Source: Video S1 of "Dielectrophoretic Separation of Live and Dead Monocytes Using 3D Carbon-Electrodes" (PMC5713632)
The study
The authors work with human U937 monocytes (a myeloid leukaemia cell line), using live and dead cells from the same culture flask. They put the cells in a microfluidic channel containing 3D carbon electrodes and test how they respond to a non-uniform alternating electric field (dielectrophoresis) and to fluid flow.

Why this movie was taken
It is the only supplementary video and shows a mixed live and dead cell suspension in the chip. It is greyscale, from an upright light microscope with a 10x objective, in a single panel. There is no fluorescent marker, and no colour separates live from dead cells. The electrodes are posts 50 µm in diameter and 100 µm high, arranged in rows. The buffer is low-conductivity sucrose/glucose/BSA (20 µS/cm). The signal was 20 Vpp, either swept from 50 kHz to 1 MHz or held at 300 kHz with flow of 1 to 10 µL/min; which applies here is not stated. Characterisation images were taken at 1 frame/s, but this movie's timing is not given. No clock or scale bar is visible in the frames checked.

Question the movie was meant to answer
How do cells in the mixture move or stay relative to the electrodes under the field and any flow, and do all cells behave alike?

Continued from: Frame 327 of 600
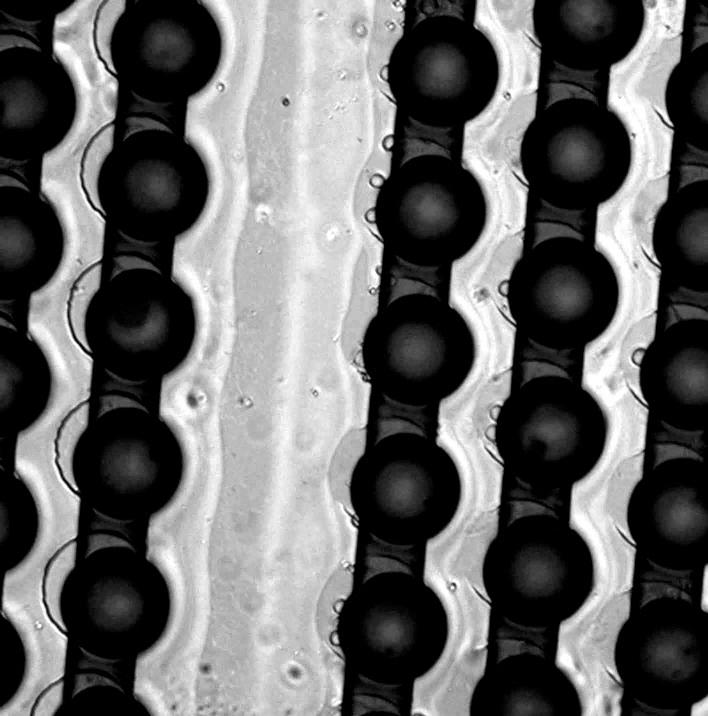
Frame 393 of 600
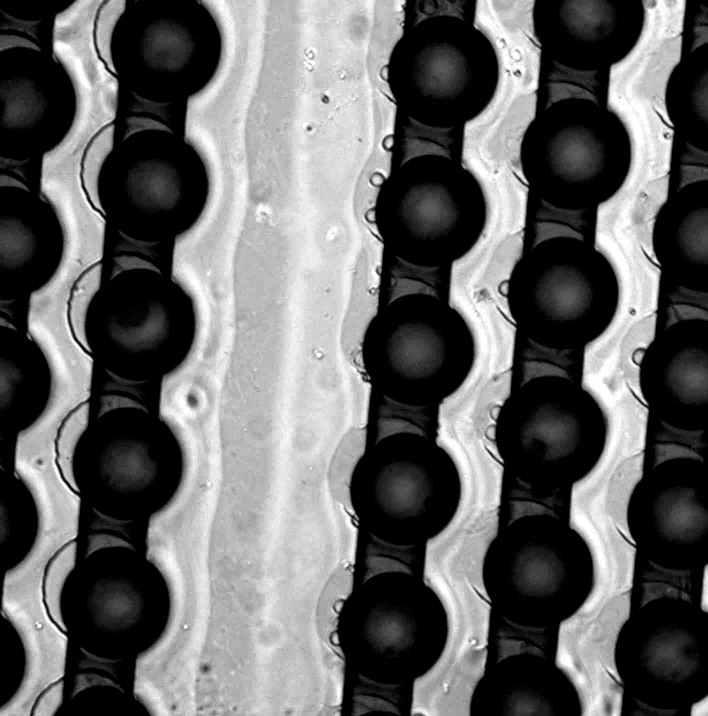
The flow still sets the pace in the wide lane, and bodies slow rather than quicken as they near the collecting row. The dark, round body creeps a little over a third of a post diameter, and its pace falls smoothly by about half. A granular body farther along covers roughly twice that and also slows, by about a third. Strong positive dielectrophoresis should quicken them as the gradient steepens, so any such pull is weak beside drag here. Slowing is expected of fluid stagnating in front of a post; weak repulsion from the post, as for a poorly polarising cell, would look similar. The smooth change argues against intermittent floor contact, leaving low height or steady rolling. A small, dark body suddenly appears close to the creeper, probably in faster fluid higher up.

Several small bodies, some smooth, emerge together beyond the collecting row and drift toward the next, so passage without capture is shared by neighbours. One held cell has by now crept about 2.5 µm along its flank toward the adjoining gap, while its neighbours barely shift; no new lasting capture is clear. Trapping, adhesion and viability remain unseparated.

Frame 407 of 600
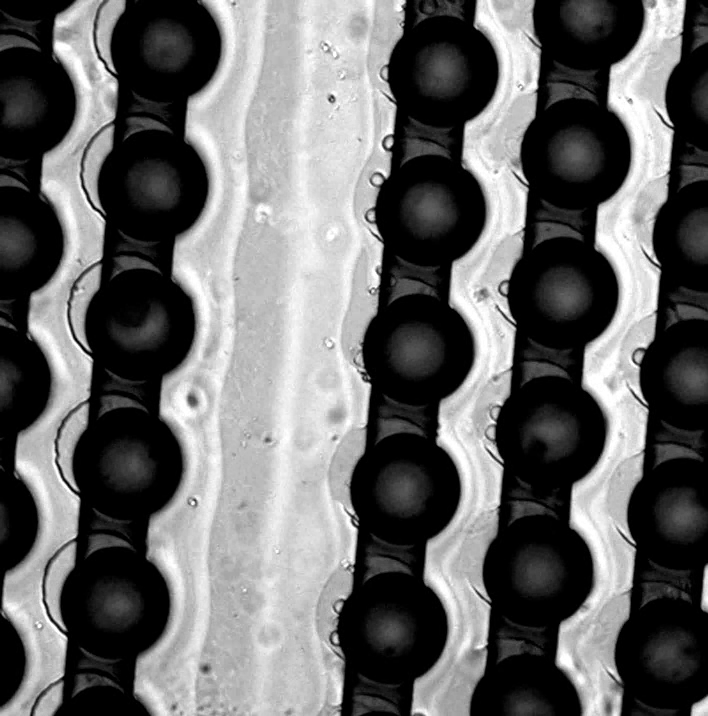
The flow carries neighbouring bodies at sharply different speeds from the opposite row, so their layer of fluid still seems to matter more than attraction to the posts. A small, smooth, round body leaves a gap and creeps about a third of a post diameter into the wide lane. Two dark bodies nearby probably cross about three-quarters of a diameter in the last move alone, in parallel and keeping their spacing. The movie holds each image for about five frames, so shared pauses are not biological; only distances between new images indicate pace.

Upstream of the collecting row, a granular pair turns from lengthwise to oblique as it drifts. Shear could rotate it, or the field could be aligning two polarised bodies.

Two smooth cells in the next lane are lost from view at a base without visibly lodging. Most held cells stay fixed, with trapping and adhesion still unseparated.

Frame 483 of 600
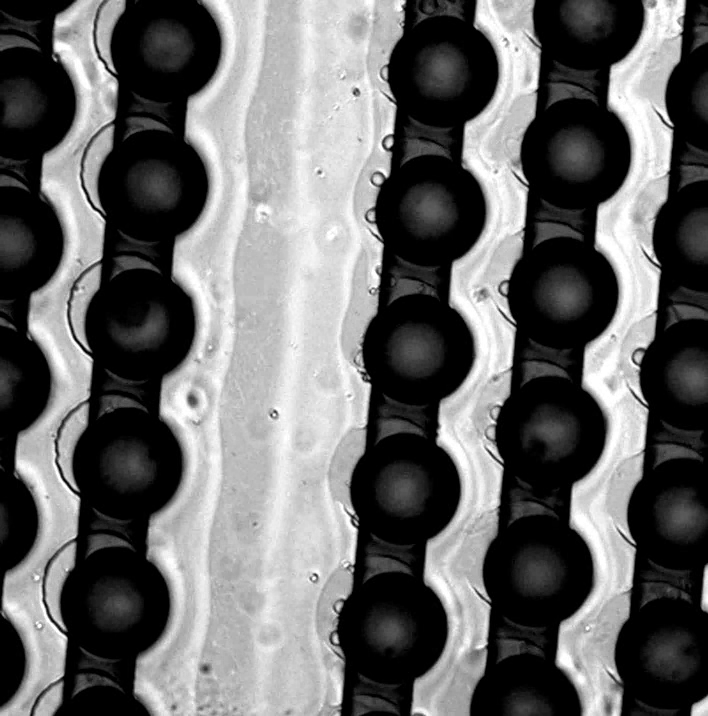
The flow still moves look-alike bodies at different speeds. The small, smooth body that had just left the opposite row keeps a fairly steady pace, covering about one post diameter on its slant. A second one of similar size and appearance, seen only later, travels about 2.5 times as far in the same time. It too keeps an even pace as it nears the collecting flank, with no inward acceleration, so this approach gives no sign of a steepening dielectrophoretic pull; it has not reached the flank. Both are about 5 µm across, small for an intact monocyte, so they could be shrunken dead cells or fragments.

The dark, round creeper advances only about a quarter of a diameter, slower than before although it is closer to the collecting row. That argues against strong attraction there; drag near the floor, fluid stagnating ahead of the post or weak repulsion could explain it. A large, pale cell crosses toward the collecting flank and soon vanishes, probably in faster fluid higher up. Most held cells do not shift, and no new capture is clear.

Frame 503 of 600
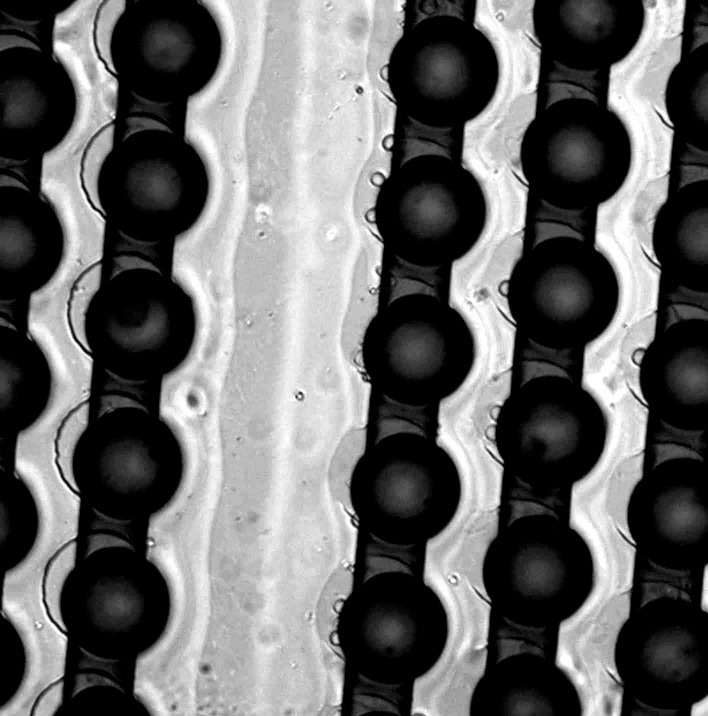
The flow probably carries the second small, smooth body past the collecting row instead of leaving it captured. It reaches the held material at the upstream edge of the gap between two posts and disappears. A body of the same size and look then appears in the narrow lane beyond, nearly one post diameter farther on. If they are the same body, it approached the flank at an even pace and crossed the connecting base about three times faster. Attraction should have quickened the approach as well, so fluid squeezing through the gap explains this better, although the crossing itself is hidden.

Its look-alike in the open lane advances only about a quarter of a diameter at its old, even pace, so position in the flow still explains speed better than appearance. The dark creeper has almost stalled short of the collecting flank, moving about a twentieth of a diameter. Floor contact, nearly stagnant fluid or weak repulsion fits this better than strong positive dielectrophoresis.

The held cells do not shift, and viability remains untested.

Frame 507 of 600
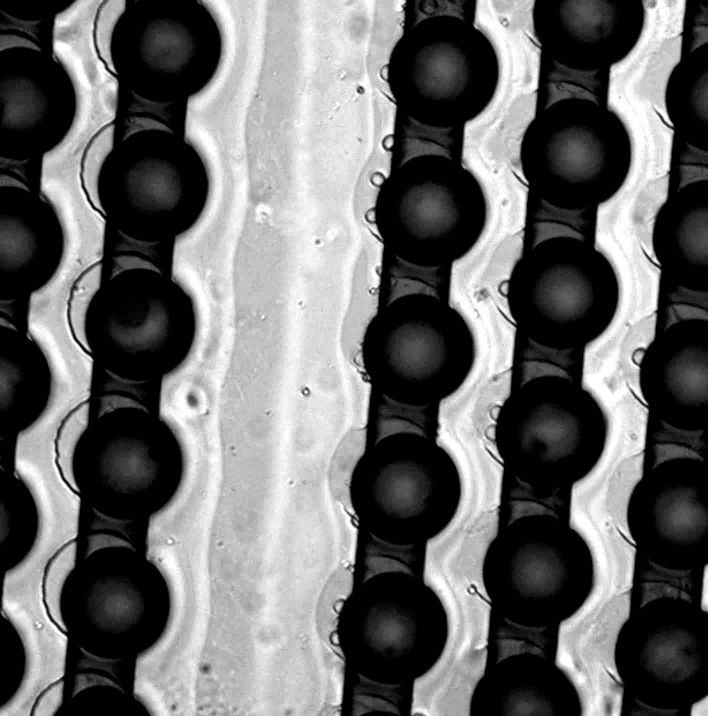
The flow carries the small, smooth body that had appeared beyond the collecting row across the narrow lane, and it now lies close to the upstream flank of a post in the next row. It covers about a fifth of a post diameter, while its look-alike in the wide lane covers only about a sixteenth, at its old pace. Their lengthwise components are opposite, as expected of fluid winding between staggered posts. Attraction to the nearer post could also bend the first path, and this body has not yet been seen to stop, so capture is not shown.

Another small body leaves the opposite row and moves about a sixth of a diameter into the wide lane. Tiny bodies there change position too much to match, probably in faster fluid at other heights. The dark creeper is nearly stationary, and the held cells do not shift, so trapping and adhesion remain unseparated.

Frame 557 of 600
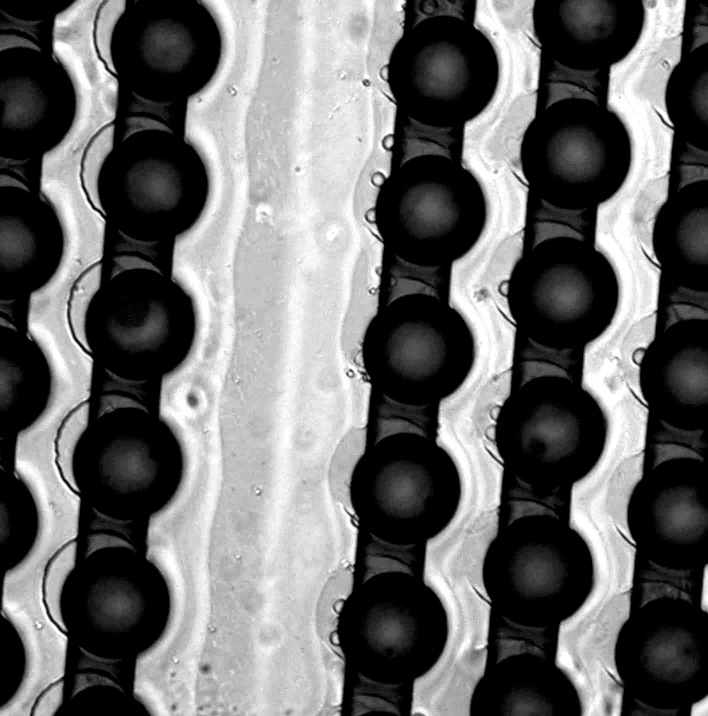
The flow brings the small, smooth body in the wide lane to the collecting row, but it slows instead of being pulled in. It covers a little under half a post diameter, with its later steps shorter, and ends just short of the granular material held on a post's upstream flank. Strong positive dielectrophoresis should quicken it there. Fluid stagnating in front of the post explains the slowing better, perhaps with floor drag, and a weak pull is not excluded. It has not yet settled, so capture is unproven.

A similar small body from the opposite row moves about twice as far in open fluid. The dark creeper advances less than a tenth of a diameter, still short of the flank.

The body that had come close to the next row's flank reaches its edge and is soon lost from view. It did not lodge visibly, so it probably passed or is hidden. The held cells do not shift; trapping and adhesion remain unseparated.

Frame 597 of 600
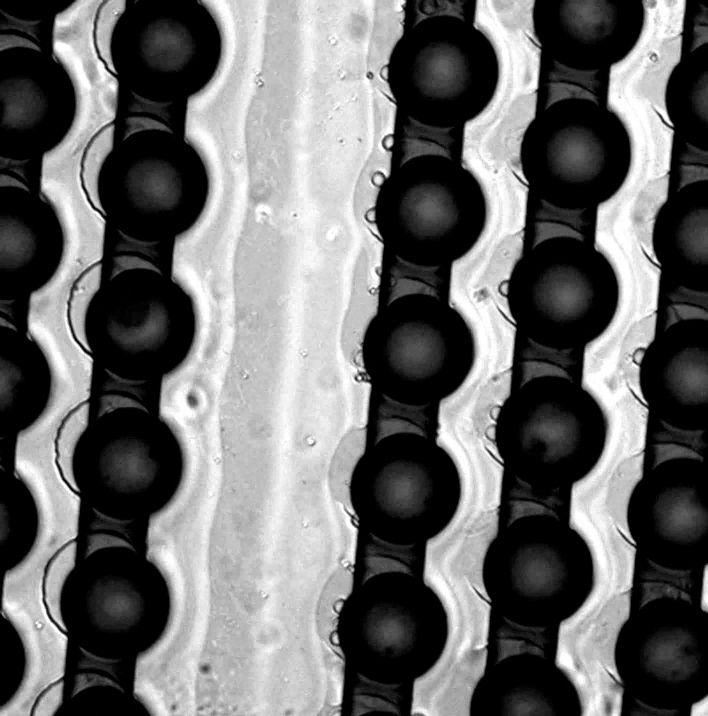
The flow has brought a small, smooth body into contact with the collecting row, giving the best candidate for new retention so far. It creeps about a tenth of a post diameter into the granular material on the upstream flank, slows further and no longer advances at the end. Slow approach to a cluttered, sheltered flank fits stagnating fluid plus adhesion or blockage. Weak positive dielectrophoresis could help hold it, but no inward acceleration shows it, and an earlier body that touched such material moved on.

A similar body crosses about two-thirds of a post diameter of open lane at an even pace. Other dark bodies appear only once, probably in faster fluid. The dark creeper advances less than a tenth of a diameter and now lies almost directly in front of a post, still short of its flank, where fluid should divide and nearly stop.

Most held cells have not shifted, but one has slid about 3 µm along its flank since the start and then stopped, so it is retained without being pinned. The bodies therefore do not behave alike: a few stay, most pass. Without a viability label or a visible release when the field is switched off, live-cell trapping remains unproven.

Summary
Fluid drag carries U937 cells through a field that, if on, is strongest near the carbon posts. In such dilute buffer, a live cell's insulating membrane and ion-rich interior should make it polarise more than the medium and be drawn to the posts; in other work on carbon posts, U937 cells switched from repulsion to attraction near 150 kHz [PMC7345647]. A leaky dead cell should respond less or be repelled.

Smooth, round cells already lie on the posts' upstream flanks at frame 1. From the first frames a shared drift across the rows carries loose bodies, and their paths bend into the gaps between posts. One large cell passes three successive rows (frames 64–164), fastest over each connecting base, and others pass too (frames 129–139, 235–240, 280–289). Similar bodies travel at very different speeds, probably at different heights. Near the collecting row some slow or almost stall (frames 330–557). One small body joins the flank by frame 597, possibly newly retained; another that touched it (frame 310) slipped through. Each image is held for about five frames and the true interval is unknown, so I give no seconds.

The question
Partly answered. The bodies do not behave alike: a few remain on post flanks throughout (frames 1, 95, 205, 407 and 597), while most drift past. The clearest passages are the large cell crossing a base beside a held cell (frames 150–164), and the large cell that skims a flank (frame 235) and is beyond the row at frame 240.

The movie does not show that live cells are trapped and dead ones pass. Nothing marks viability, the field state is not shown, and no release at switch-off is seen. The retained cells were there at the start, so field trapping, adhesion and earlier settling all remain possible. Bodies speed up in the gaps and slow in front of posts, as fluid does; I find no inward acceleration that flow could not explain.

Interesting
1. One held cell slides about 3 µm along its flank, toward the adjoining gap, between frames 1 and 450, then stays, while most of its neighbours move less than 0.5 µm. This suggests a sliding or rolling contact rather than firm adhesion. I am confident of the movement, less of its cause. Tracking held cells while switching the field off and raising flow would test it.

2. Held cells look about 7 µm across, smaller than a passing cell of 8–9 µm (frame 103). Dielectrophoretic force grows with volume, but drag only with diameter, so large cells should be easier to trap. Height, adhesion or membrane state may override size. My confidence is low to moderate because focus affects apparent size. Viability dyes and imaging in depth would test it.

3. Visible retained cells lie mainly on upstream flanks, although the field should attract cells to both sides. Flow delivery followed by contact could explain this; I am fairly sure of the pattern, but edge contrast could hide downstream cells. Reversing flow, with and without field, would test it.

